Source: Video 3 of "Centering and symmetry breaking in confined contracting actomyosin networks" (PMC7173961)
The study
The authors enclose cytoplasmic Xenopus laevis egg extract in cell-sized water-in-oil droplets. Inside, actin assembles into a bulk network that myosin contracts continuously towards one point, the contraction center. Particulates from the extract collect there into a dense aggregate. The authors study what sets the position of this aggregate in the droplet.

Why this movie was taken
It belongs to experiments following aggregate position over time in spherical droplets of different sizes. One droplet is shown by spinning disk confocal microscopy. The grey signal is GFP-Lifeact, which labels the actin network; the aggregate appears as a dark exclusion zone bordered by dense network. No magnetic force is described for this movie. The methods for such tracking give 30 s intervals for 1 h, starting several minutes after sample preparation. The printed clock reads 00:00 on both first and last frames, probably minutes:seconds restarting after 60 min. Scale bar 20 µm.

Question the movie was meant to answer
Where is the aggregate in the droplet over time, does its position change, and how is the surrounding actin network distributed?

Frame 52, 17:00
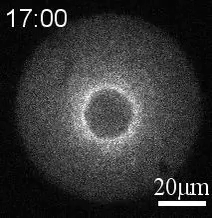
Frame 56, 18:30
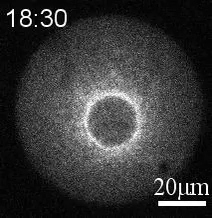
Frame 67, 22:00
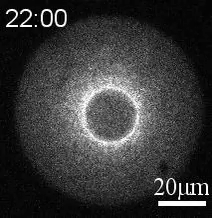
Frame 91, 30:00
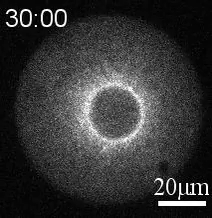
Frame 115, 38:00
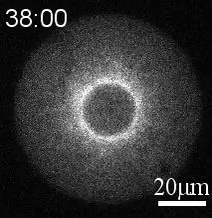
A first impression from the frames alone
Two transient actin strands point almost along the direction in which the aggregate escapes about 20-25 minutes later. Frames: a short spur leaves the shell around 25:30 and another joins it at 30:00. Both leave the same flank. By eye, both lie within about 10-20 degrees of the final displacement from droplet middle to resting place (56:30 to the end). The notes call their role unclear and do not compare their direction with the exit. Inference: they could be the visible parts of bundles repeatedly linking the center to one boundary region, so the capture side may have been favored long before the run. Two short, noisy features can align by chance, and neither is seen to reach the edge.

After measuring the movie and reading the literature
Early actin spurs match later escape direction
In one droplet, two faint actin strands pointed almost exactly where the central clump escaped over 20 minutes later, but most equally strong strands (9 of 13) pointed elsewhere and none was seen to reach the edge, so a chance match is the likeliest reading.

The test that matters, strand angle against exit angle across droplets, cannot be run: the five movies contain one spontaneous escape. What follows concerns one droplet.

The observation holds. Two of two spurs are visible on the shell, at frames 76-79 and 91. They stand 14-16% above the local network, against 5% scatter, at 98-106°; the final resting place is at 101°. They are peaks of a faint ridge at 100-102° over frames 70-131, the strongest sustained ridge before escape. Its 20-minute persistence exceeds a block-rotation null (p from below 0.002 to 0.020); over 10 minutes the result depends on block size (0.012 to 0.126).

The proposed meaning, early links to a favored patch of boundary, is not supported. Links should reach the edge, but the excess fades by about 13 µm into a 27 µm gap in both cases. They should pull, but neither spur is followed within three minutes by motion within 20° of it. They should be present at the run, but the ridge is near zero at frames 132-150, apart from one event at frame 133. Escape itself begins at 60-75° and turns to 98-101° later.

Nor are the spurs rare. Of 13 events at least as strong as the weaker spur, 9 lie more than 20° from the exit; of the four strongest, three do. The four near the exit exceed the 1.5 expected, but only modestly.

Several measurements lean the other way. Three events fall at 102-104°. The frame 133 event preceded a 2.6 µm move at 88°. Noise on the lower flank is not unusual, so visibility does not explain the match. A random ridge would fall within 5° of the exit about 3% of the time. Finally, the movie-wide test of ridge against later motion found nothing, but injected signals show that it has little power, so it does not count.

The source paper attributes escape to transient, stochastic attachment; its Appendix 2 model moves the engaged aggregate along its current displacement, with no preset side. Its figure of this droplet skips 25-30 min. Boundary-spanning bridges are described in PMC7295813, and a review proposes that local actin density can bias the side.

I judge ordinary strands with a chance match about 75% likely and an early favored side about 17%. Cause, force and boundary contact are untested. Volumetric imaging of many escaping droplets would decide.

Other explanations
1. Early favoured capture side (repeated weak or out-of-plane links to one boundary patch), about 17%. For: angle match, 20-min persistence above the block null, 3 events at 102-104°, and the move after frame 133. Against: 0 of 2 spurs reach the edge or are followed by motion along them; ridge weak when the run begins; early escape off-axis. Links out of plane or below the contrast of this file are not excluded.
2. Noise or compression only, about 3%. Against: several distinct images, radial extent, 4 bright and 0 dark events at the stronger threshold, persistence above null. For the weaker threshold there are 13 bright and 3 dark, so a few weak events may be noise.
3. Shell shape or fixed camera pattern, about 5%. Against: no excess at 0-8 px, only further out. The camera test is weak: between left and right aggregate positions the peak shifts 5 px in the image and 3 px relative to the aggregate.

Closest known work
Nearest: PMC7295813 (opened, passages). Extract droplets in which actomyosin bridges form stochastically and pull the cluster to the edge, seen in bright field and tested by laser ablation, with F-actin increasing again on the near side. Same: actin strands between cluster and boundary. Differs: bridges span the gap and act during motion; no early directional sign is reported in the passages read.
PMC7173961 (source, opened): same droplet, transient boundary attachment; no strand direction before escape.
PMC13639344 (review, opened, passages): says cluster side is random and that small offsets or local differences in actin density or length can bias the direction of percolation. This states the idea as a model, not as an early measurement.
PMC5067607 (search result only; not opened): boundary attachment steers gel contraction.
Left as new: only that in 1 droplet a faint ridge matched the exit angle over 20 min earlier.

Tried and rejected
Strongest ridge against motion or displacement 0.5-20 min later: mean cosines -0.04 to 0.13, no clear relation. This negative does not count: with strands injected along future motion in 40% of three-image blocks, the mean cosine rose only from 0.02 to 0.14, against a null scatter of 0.09. 
Motion after the 13 census events: toward the strand in 7, 9 and 7 of 13 at 1.5, 3 and 5 min (mean cosine 0.10, 0.26, 0.04), not distinguishable from half.
Single-image census with per-angle scaling gave 2 of 16 near exit, 1.8 expected. The 3-image version gave a modest excess, so the first draft's claim that a dim flank accounts for the match is withdrawn.
Full angular excess against later motion: r = 0.08-0.12, about 2.5-3 null s.d.. This goes with a link between actin asymmetry and motion, but a cosine test reads only broad asymmetry, not strands.
Horizontal-strip t values are inflated by shell curvature. A strand count in Video 1 at a 15% threshold returned none though strands are visible, so it is not used. Detector control: a 15% strand injected in three images was the top ridge in 75% of 300 trials. Droplet fits near 102 px were discarded; 147 stable fits were used.

